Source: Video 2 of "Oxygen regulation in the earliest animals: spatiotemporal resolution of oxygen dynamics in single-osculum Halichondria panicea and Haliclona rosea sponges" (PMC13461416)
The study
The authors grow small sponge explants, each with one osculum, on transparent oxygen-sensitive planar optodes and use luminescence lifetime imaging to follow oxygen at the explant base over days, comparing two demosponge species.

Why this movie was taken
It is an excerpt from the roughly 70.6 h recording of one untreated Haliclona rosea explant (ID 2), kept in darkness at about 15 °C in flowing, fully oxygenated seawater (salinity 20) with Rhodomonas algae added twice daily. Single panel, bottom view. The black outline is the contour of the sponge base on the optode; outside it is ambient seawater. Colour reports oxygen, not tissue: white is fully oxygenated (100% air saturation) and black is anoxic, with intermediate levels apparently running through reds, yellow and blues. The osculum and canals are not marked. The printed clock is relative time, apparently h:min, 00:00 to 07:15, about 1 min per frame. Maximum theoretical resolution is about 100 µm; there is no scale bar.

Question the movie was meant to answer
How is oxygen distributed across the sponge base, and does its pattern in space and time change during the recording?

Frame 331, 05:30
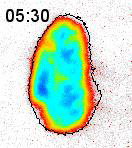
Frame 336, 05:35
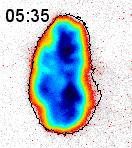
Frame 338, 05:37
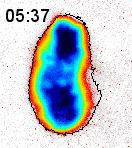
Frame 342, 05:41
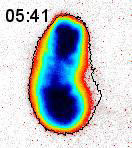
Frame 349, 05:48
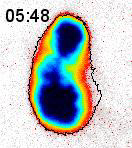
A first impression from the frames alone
The near-synchronous collapse starts where the faint circulating deficit has just returned, then spreads far faster. Seen: a trace barely above noise persists from about 03:49, creeps along the broad-end margin and reaches this flank by 05:10. At 05:23 the deepest oxygen loss is centred on the same flank, close to the trace, while most of the base is only moderately depleted. The local deficit covers roughly a fifth of the base length per hour; the collapse crosses the body in minutes. Inference: two spreading modes may exist, slow local canal narrowing and a fast body-wide arrest, with the first possibly triggering the second or both sharing an upstream cause. One coincidence cannot show cause.

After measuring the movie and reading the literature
Sponge-wide oxygen loss began at lingering patch
In the one filmed case, a faint low-oxygen patch crept along a sponge's edge for over an hour and strengthened on one side, and a few minutes later nearly the whole base lost oxygen, beginning beside that patch; most such patches in the same sponge led to nothing of the kind.

One collapse was filmed, in one Haliclona rosea explant, and the cause of its starting place is untested: no other collapse is available to map and nothing was stimulated. The test that could be run speaks against a simple trigger. Of 12 local low-oxygen patches in the three movies, only one, the last here, was followed by collapse; several of the others were larger.

What is seen is solid for this event. A faint deficit, 19-59 robust SD above the rest of the base but close to white, moves along the broad-end margin from frame 217 and reaches the flank by 312, at about a quarter of the base length per hour. Two 9-px steps mean that one continuous object is likely rather than proven. From 312 the patch deepens alone; at 318 (05:17) it doubles in area, and 99% of the base is affected by 326. Tissue within about 3 mm joins in order over four minutes; tissue 30-60 px away joins together at frame 323. So this is a local lead followed by near-synchrony, not a single fast front.

Several measurements weaken the reading. The best-fitting origin lies about 12 px from the trace, and the order is mostly lost at deep depletion. Haze over the rest of the base appears within one or two minutes of the flank jump, when ambient background also steps up. The flank is a recurrent site: it held a deficit in all three movies, 76 of 512 frames, and only once did collapse follow.

The simplest account is a fall in ventilation of the whole sponge that shows first where flow was already poor. Contraction is inferred; neither canals nor osculum are visible. Local triggering stays possible but needs a permissive state as well.

The source reports that the spiral pattern dissipates and becomes synchronous. The text read does not say where or how fast, and the Fig. 5A transect misses the margin trace. Fig. 2B shows a similar order in one H. panicea event, with early haze elsewhere, while Fig. 5B has more faint bands without collapse (about 4) than clear ones before it (about 2 of 5). Figures S1-S3 could not be displayed.

Local start followed by body-wide contraction is known from Tethya, and one-ended starts from Ephydatia. What remains new is one oxygen-level case in which the starting side was the end point of a faint travelling deficit.

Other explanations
(1) Local flank activity triggers the arrest, 0.15. For: lead of 5-6 min and ordered recruitment of neighbours. Against: 11 of 12 patches without collapse, including larger ones (337-419 px here, 1226 px in Video 1, 2806 px and cyan-level in Video 3, against 179 px before the collapse). A special state of the sponge, rather than the patch, must matter.
(2) Head start: a uniform arrest makes already depleted pixels cross first, ~0.12 as sole cause. For: near-synchrony beyond 30 px, haze by 316-318. Against: previously oxygenated flank tissue (y75,x38) leads the centre by 3-4 min.
(3) Coincidence at a recurrent site, ~0.05. Flank occupied in 12 of 306 earlier frames here, 23 of 141 in Video 3, 31 of 55 in Video 1, so a random moment finds a deficit there about 13% of the time; not negligible for n=1, but the uninterrupted strengthening into the collapse argues against pure chance.
(4) Optical artefact <0.03: background steps at 318 and 326 are real, but the compact flank growth starts at 312-313. An external disturbance (feeding times are not given) that provoked contraction cannot be excluded. 
Diffusion from the patch alone is too slow (about 1-2 mm in 8 min, established physics).

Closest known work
Nearest: PMC1502136 (Tethya wilhelma, opened by passages): endogenous contractions 'seem to be triggered locally' and spread like a wave; glycine gives a local basal phase, then quite simultaneous whole-body contraction. Same: local start, then global. Different: body outline rather than oxygen, other species, no long travelling deficit. Left as new: an oxygen-level case in which the starting side is the end point of a faint travelling deficit, in one event. PMC11883242 (Ephydatia, opened by passages): shaken sponges' excurrent canal response starts at one end near the osculum and moves as a wave; drug-evoked ones are simultaneous. PMC3890488 (opened by passages): sensory cilia of the osculum; nothing on preceding local deficits in the passages. PMC13461416 (source, opened): the transition and two pattern classes, not their spatial link. Kumala et al. 2021 (H. panicea optodes) was not found and not read.

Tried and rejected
A first component count and flank maxima were spoiled by outline pixels (first lines of); redone with outline pixels removed. Patch counts depend on threshold: merging makes Video 3 one patch, and the final trace is split in two. A strip-front measure failed (last lines). Video 1's flank position was matched by an estimated 9,7 px shift. Single advancing front: rejected beyond ~30 px.

